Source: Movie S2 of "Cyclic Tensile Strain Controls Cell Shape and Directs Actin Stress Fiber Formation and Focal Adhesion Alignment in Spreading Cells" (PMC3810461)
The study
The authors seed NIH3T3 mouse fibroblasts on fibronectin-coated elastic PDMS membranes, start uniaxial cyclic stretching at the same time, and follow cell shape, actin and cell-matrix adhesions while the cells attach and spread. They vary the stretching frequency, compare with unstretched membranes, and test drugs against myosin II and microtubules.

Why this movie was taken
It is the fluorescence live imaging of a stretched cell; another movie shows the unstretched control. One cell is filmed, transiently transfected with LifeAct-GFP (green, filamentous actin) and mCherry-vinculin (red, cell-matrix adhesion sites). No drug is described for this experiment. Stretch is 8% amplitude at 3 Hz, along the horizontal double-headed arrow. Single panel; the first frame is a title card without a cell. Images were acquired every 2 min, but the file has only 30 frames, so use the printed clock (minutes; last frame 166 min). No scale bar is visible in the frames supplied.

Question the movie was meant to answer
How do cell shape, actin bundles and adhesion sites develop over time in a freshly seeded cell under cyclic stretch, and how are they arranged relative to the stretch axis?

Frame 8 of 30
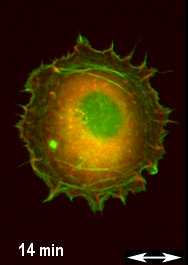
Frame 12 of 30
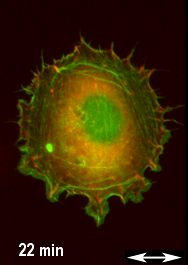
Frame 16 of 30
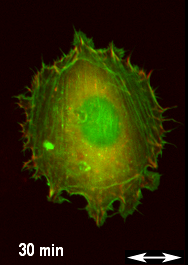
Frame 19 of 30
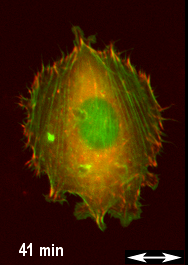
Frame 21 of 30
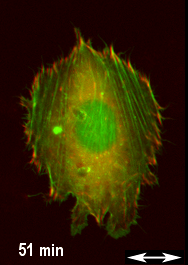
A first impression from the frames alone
Two dark-lumened, actin-rimmed compartments persist for over an hour and then lose their actin coat. Seen: a mesh of LifeAct at the nuclear margin, present from the first minutes, resolves into ring-like profiles with dark centres that seem to overlap or dent the nuclear outline. A second ring forms toward the lower end by about 10-14 min. Both keep patchy LifeAct rims to roughly 76-86 min and later look like dark holes with little rim. Established: actin coats on macropinosomes and endosomes usually last minutes. Inference: these may be large vacuoles or macropinosomes internalized during the early ruffling near the notch, with unusually long-lived actin, or invaginations of the dorsal surface. Stretch-driven membrane folding is a speculative cause.

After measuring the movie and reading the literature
One cell cavity stays edged with actin
In one freshly settled mouse cell under rhythmic stretch, four dark bodies were followed, at least two of them about 2 micrometres wide, and a lopsided actin patch stayed beside one of them in the sampled images for over an hour, after which the patch faded and the dark body remained.

What these bodies are cannot be tested: this cell has no membrane, fluid, lipid or depth information. The strongest claim also shrinks on counting. Of four dark bodies tracked in one cell, only one, L1 near the lower end, has a clear actin patch that lasts over an hour and then goes.

Why it could matter: a fibroblast that settles and flattens can swallow droplets of medium. Actin at such macropinocytic structures normally lasts about a minute and a half and must be shed for the vesicle to mature. The first reader proposed two compartments that kept it over an hour.

The dark bodies are real. Late on, all four are darker than nearly all control paths in the same cell; the two measured are about 2 micrometres wide, by a scale read by eye from Fig 2A. L1 already excludes mCherry-vinculin at 4 min, though not detectably at 2 min, so it did not form at 10-14 min as first described.

Beside L1, LifeAct rises by 14 min, is highest to 46 min, about halves by 51-86 min and is near background at 136-166 min. Its rim is brighter than all 109 and 129 control paths in frames 15-20 and 21-25, and unremarkable in frames 26-30. It is a one-sided knot and not a closed ring; early on the green centre is not even dark. The nuclear-side body U2 has a rim above 95% of controls in one window of four. Its partner U1 and the second lower body L2 have none; L2's apparent late rim was the L1 knot. Focus and saturation checks do not explain the loss, but late images are 5-20 min apart, so repeated short patches remain possible.

Macropinosome-like vacuoles fit the size and the early LifeAct patches nearby, and partial coats beside bare neighbours are known. Against this, L1's actin rises after the lumen exists and lasts far too long. Lipid droplets with actomyosin foci are nearly as likely. Surface dilations disappear within minutes.

Two holes tracked in the unstretched cell have no actin rim, but with one cell each nothing follows about stretch. The phase movie cannot test it.

The paper shows this cell in Fig 2A and does not mark or discuss the bodies; Figs 1, 3, 4 and S3 do not either. What is left as new is one long-lived actin patch on one body in one cell. Dextran at seeding, a lipid dye and z-stacks would decide its identity.

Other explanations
1. Lipid droplets or other pre-existing dense organelles with actomyosin foci nearby (30%). FOR: dark, persistent, steady size, touching pairs, present by 4 min, mostly uncoated; actin foci occur between droplets. AGAINST: those foci are transient; L1-L2 spacing only fluctuates between 7.1 and 11.4 px, 9.1 at 22 min and 8.6 at 166 min. No dye.
2. Surface pits, folds or vacuole-like dilations (10%). FOR: similar size, silicone substrate, stretch. AGAINST: these resorb in about 2-3 min.
3. Engulfed debris or autolysosomes with repeated actin patches (10%). Untested; late 5-20 min sampling cannot exclude repeated short patches.
4. A stable actin knot that merely travels beside L1 (10%). FOR: eccentric, not a closed ring, green centre not dark early. AGAINST: stays within about 2-6 px of L1 as both move about 20 px. Chance crossing filaments alone are excluded for L1 by control paths, not for U1 or L2.
5. Red crescent at U2: vinculin-rich cytoplasm wedged against the dark nucleus, or bleed-through, rather than vinculin on a vacuole; red rim brightness is unremarkable in all windows (17-83% of controls).
6. Late lumen darkening may be cell thinning, so loss of actin rests on rim brightness only.

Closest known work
Nearest by process, PMC8236918 (opened): actin on macropinocytic structures in COS-7 lasts about 92 s with CYRI-A and 212 s without. Same: LifeAct at micrometre vesicles. Left as new: actin beside one body for over an hour in a spreading NIH3T3 cell, n = 1.
PMC6023832 (opened), nearest in appearance: about 28% of endocytic vacuoles in pancreatic acinar cells are LifeAct-coated, a third incompletely, neighbours bare. Differs: stimulated secretory cells; coat dynamics left to later work.
PMC8590015 (opened): macropinosomes must shed a gapped actin coat; without Phafin2 they stay coated until they collapse. Differs: L1 does not collapse.
PMC5380971 (opened): transient actomyosin foci at lipid droplets in U2OS. Differs: duration, dye-identified droplets.
PMC4490354 (opened): 2 um dilations and stretch reservoirs resorbed in 2-3 min. Differs: lifetime.
PMC11542918 (title and opening only): giant vacuoles in detached cells with disrupted actin.

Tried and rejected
Annulus brightness did not separate any rim from random minima. Single-frame sector counts were mostly inside the control range for U2 and often for L1. Co-moving averages then supported L1, weakly U2, and not U1 or L2. My earlier use of U2's centre-to-rim depth as coat evidence is withdrawn because it includes lumen darkness. Automatic search for the red lumen at 2-4 min failed; a fixed-position test found it at 4 min but not 2 min. Separation of L1 and L2 by the knot: rejected. Nuclear dent at U1/U2: seen by eye, not measured. Not possible here: dextran, lipid or membrane label, z-stack, more cells.

